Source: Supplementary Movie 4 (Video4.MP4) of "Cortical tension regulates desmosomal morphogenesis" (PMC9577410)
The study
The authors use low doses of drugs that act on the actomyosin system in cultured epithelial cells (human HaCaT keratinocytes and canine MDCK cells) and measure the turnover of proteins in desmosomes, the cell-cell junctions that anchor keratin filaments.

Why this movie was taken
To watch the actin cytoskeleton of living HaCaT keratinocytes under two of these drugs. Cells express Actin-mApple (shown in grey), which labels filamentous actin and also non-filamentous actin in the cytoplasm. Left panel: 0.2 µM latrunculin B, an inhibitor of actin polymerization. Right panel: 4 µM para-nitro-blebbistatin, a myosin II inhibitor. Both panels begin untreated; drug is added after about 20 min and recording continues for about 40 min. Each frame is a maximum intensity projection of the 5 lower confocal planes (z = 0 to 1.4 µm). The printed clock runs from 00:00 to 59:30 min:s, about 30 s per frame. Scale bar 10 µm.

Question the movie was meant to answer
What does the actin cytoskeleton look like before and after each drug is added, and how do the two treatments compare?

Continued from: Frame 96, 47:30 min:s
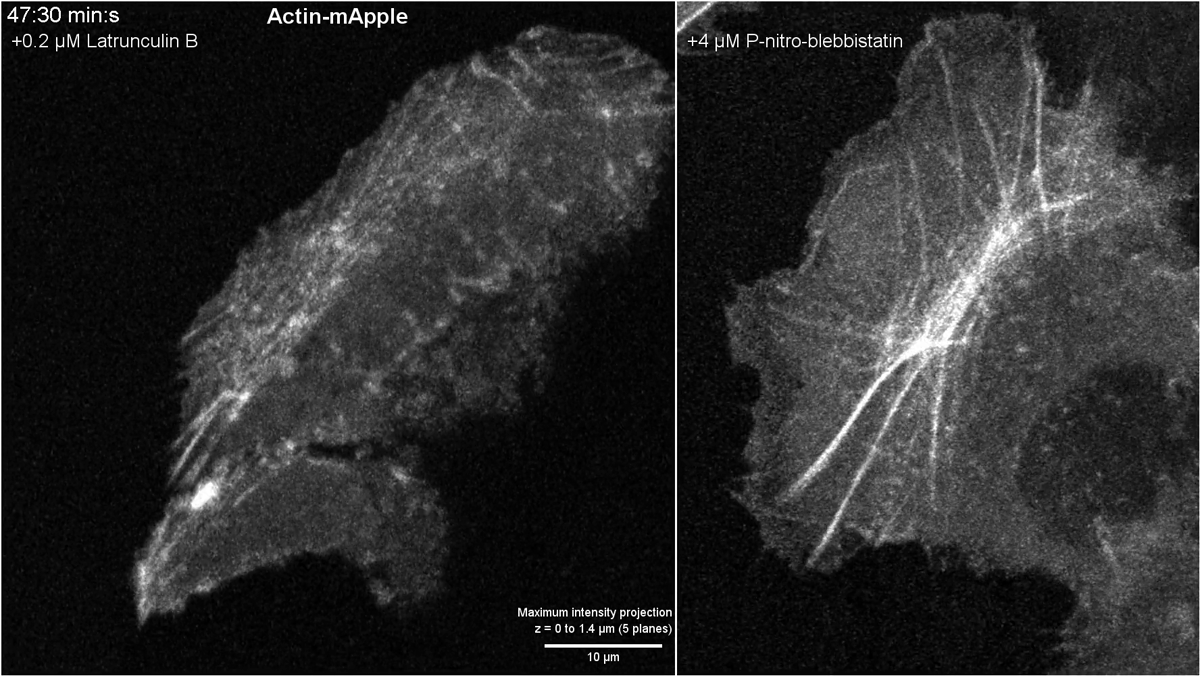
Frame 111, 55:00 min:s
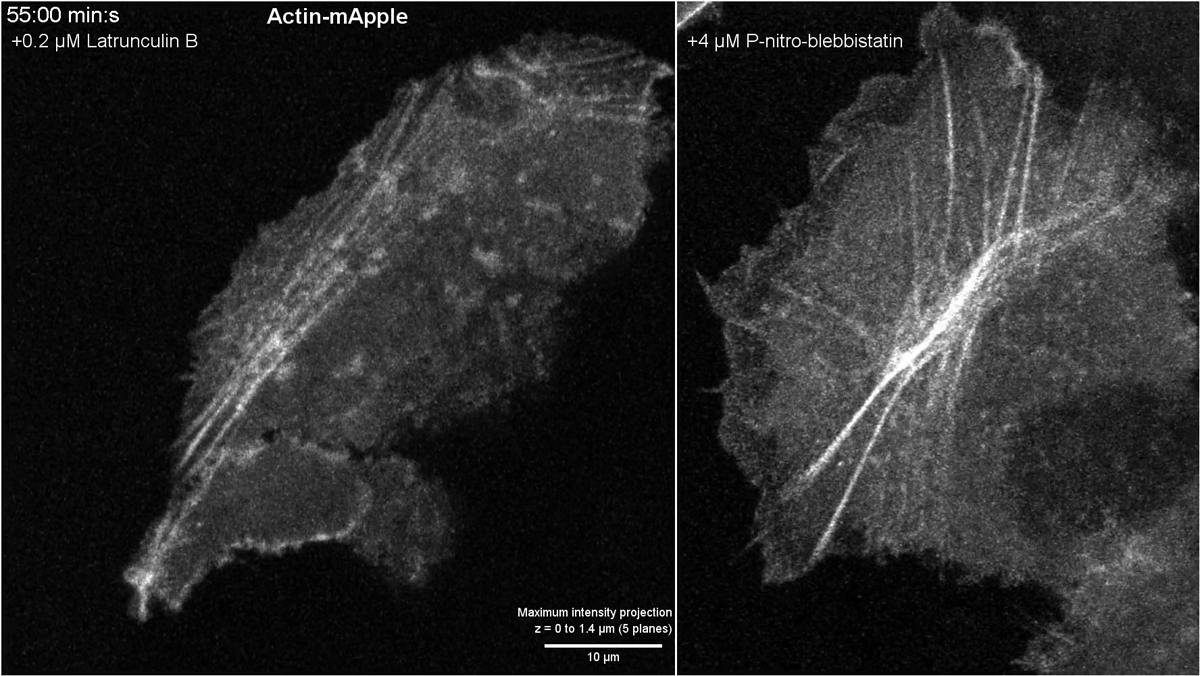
Both cells are again building long, aligned actin bundles, so the divergence I described at 47:30 was temporary. In the latrunculin-side cell, grainy strands join from about 51:00 into parallel fibres that reconnect the arc with its lower bundles. Enough monomer evidently remains for assembly or realignment, though a focus shift may sharpen the last step. The large bright focus in the neighbour disperses by about 49:00, and a star-shaped focus on the upper arc appears at 52:30 and is gone by 55:00, arguing against stable collapsed aggregates.

In the blebbistatin-side cell, the arc tightens into a narrow cable, and the kinked junction at its lower end resolves by about 51:00, so the lower bundle runs almost straight into it. Much of the cable no longer drifts inward, although some strands still do, so a slowed flow is compatible with alignment. The margin sends out spikes and sharp corners, one linked to the arc by thin fibres, and the sheet regains nearly all the area it lost, so polymerization still supports spreading.

The latrunculin-side neighbour forms a rounded, bleb-like bulge at its corner from about 51:00, largest at 52:30, which shrinks by 55:00 as actin lines its lower edge. Pressure on a locally weakened cortex could explain this.

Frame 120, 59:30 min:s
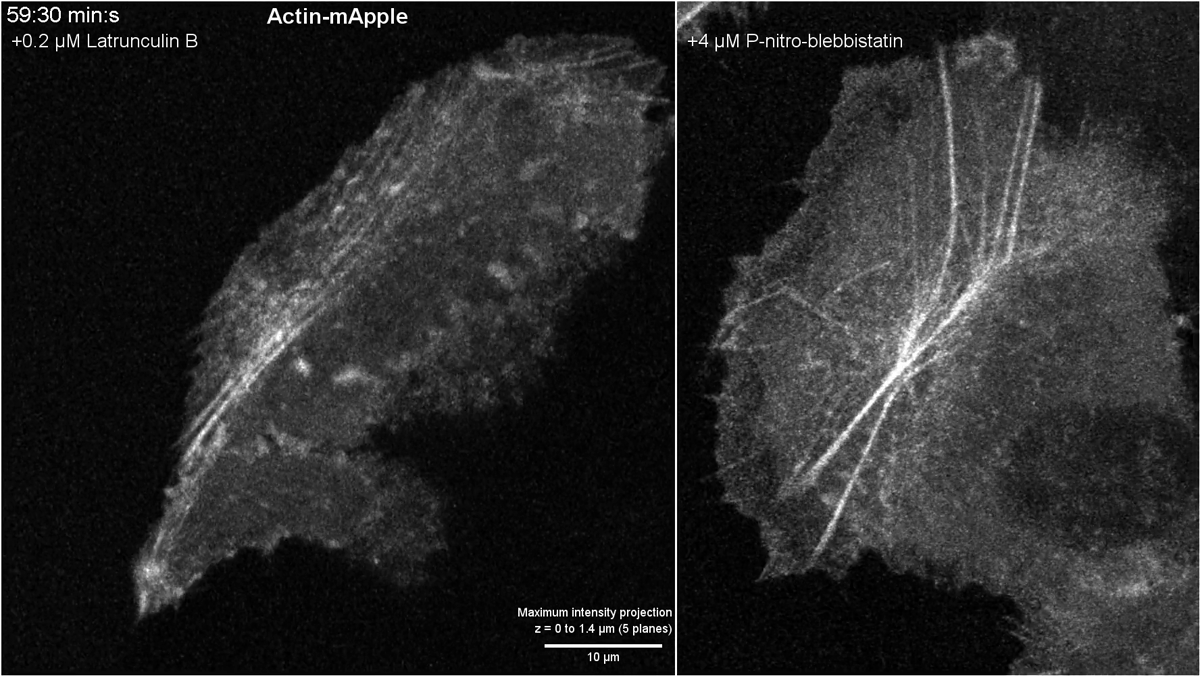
Under blebbistatin, the bundled network is rewired rather than dismantled. The arc's single cable thins and opens at its upper end, and its far wing fades, while a long radial fibre becomes traceable past its former endpoint, bending into a shared crossing with the lower bundles. Anchored outer ends and residual pulling or crosslinking could produce this. At the margin, spikes and a lobe separated by a slit appear by 57:00, then a sharp corner, before the sheet refills by 59:30: polymerization still drives rapid protrusion.

Under latrunculin, actin concentrates at one end of the arc. The lower bundles draw together into one narrow, brighter cable, so compaction is still possible, while the upper arc dims and breaks into short dashes that stay aligned with it. The neighbour's edge-lining actin fades from about 57:00, so that reinforcement was temporary; its bulge returns briefly at 56:00 and is gone by the end. Limited monomer supply probably makes repair incomplete.

Overall, neither low dose abolishes bundles or edge activity: the latrunculin-side actin ends dimmer in its upper arc, more granular and clumped, the blebbistatin-side with fewer, long, discrete fibres after its inward arc flow slowed. With one field each and strong pre-drug fluctuation, this comparison remains tentative.

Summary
Epithelial cells balance actin polymerization, which pushes the edge outward, against myosin II pulling on bundles that are probably anchored by adhesions. Before drug (00:00–19:30), both cells remodelled continuously. The latrunculin-side cell kept a thick, nearly stationary arc behind a ruffled fringe that was already lacy by 17:00–19:00, while the blebbistatin-side cell linked radial bundles to an arc whose strands drifted inward at about 0.2–0.3 µm/min as its margin alternated between lobes and scallops. The apparent breakup at 19:30 was a focus shift.

After latrunculin, the arc and edge bundle began to dim within minutes, the arc's strands slid inward, and the fringe gave way to short spikes and edge foci by 25:00. Arc contrast fell to about 60% of its pre-drug level, mostly before 28:00. The arc partly realigned near 40:00 and 55:00; by 59:30 its lower bundles had compacted while its upper stretch was faint. This suggests that assembly was limited but not stopped.

After blebbistatin, the arc loosened from about 21:00, realigned from 36:00 and compacted into a cable by 47:30. Its inward drift, still about 0.3 µm/min up to 31:00, slowed to about 0.15 by 40:00 and nearly stopped in much of the arc after 46:00. The visible sheet lost nearly a fifth of its area by 32:00 and regained nearly all of it by 54:00. By 59:30 a few long fibres met at a shared crossing. Residual motor activity, crosslinking or both could explain this.

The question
The movie answers partly. Untreated cells have dense arcs, distinct bundles and active edges (00:00, 18:30). Low-dose latrunculin leaves bundles but makes actin more granular and clumped, with a reduced ruffled fringe and a dimmer, patchy arc (25:00, 47:30, 59:30). Low-dose para-nitro-blebbistatin leaves long, discrete fibres that reconnect and converge, a slowed arc flow and a margin that withdraws and then protrudes again (25:00, 32:30, 47:30, 59:30). Neither dose abolishes filament organisation. The contrast in final architecture is visible, but causation is uncertain: there is one field per drug, the starting architectures differ, pre-drug fluctuation is strong, focus changes, the label bleaches, and no vehicle control is shown. Tension and myosin activity were not measured.

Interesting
Under blebbistatin, arc strands join into a cable while their inward flow slows (40:00–55:00). In other cells arcs fuse as they flow inward (PMC7109629), and myosin-driven flow persists until myosin activity is very low (PMC3726642), so stalled inner strands may collect later ones. The slowing is clear in this cell, the mechanism uncertain. Imaging myosin light chain and alpha-actinin across doses with vehicle, and laser cutting to test tension, would help.

Under latrunculin, the arc's lower bundles outlast its upper stretch (32:30, 47:30, 59:30), and a bright focus travels about 7 µm along the arc between 42:00 and 45:30. Adhesions might stabilise filaments at one end while a break elsewhere is reeled in by myosin. I am fairly sure of the pattern and movement but not of the cause. Paxillin and myosin imaging with actin photobleaching at both ends would test this.

The latrunculin-side cell's contact with its neighbour opens and closes repeatedly, with thin bridges at 25:00. Desmosomes or adherens junctions might hold the bridges while the membrane between them separates. The opening is clear but also occurred before drug, so a drug effect is doubtful. Desmoplakin, E-cadherin and membrane markers, compared with vehicle, could identify the bridges.

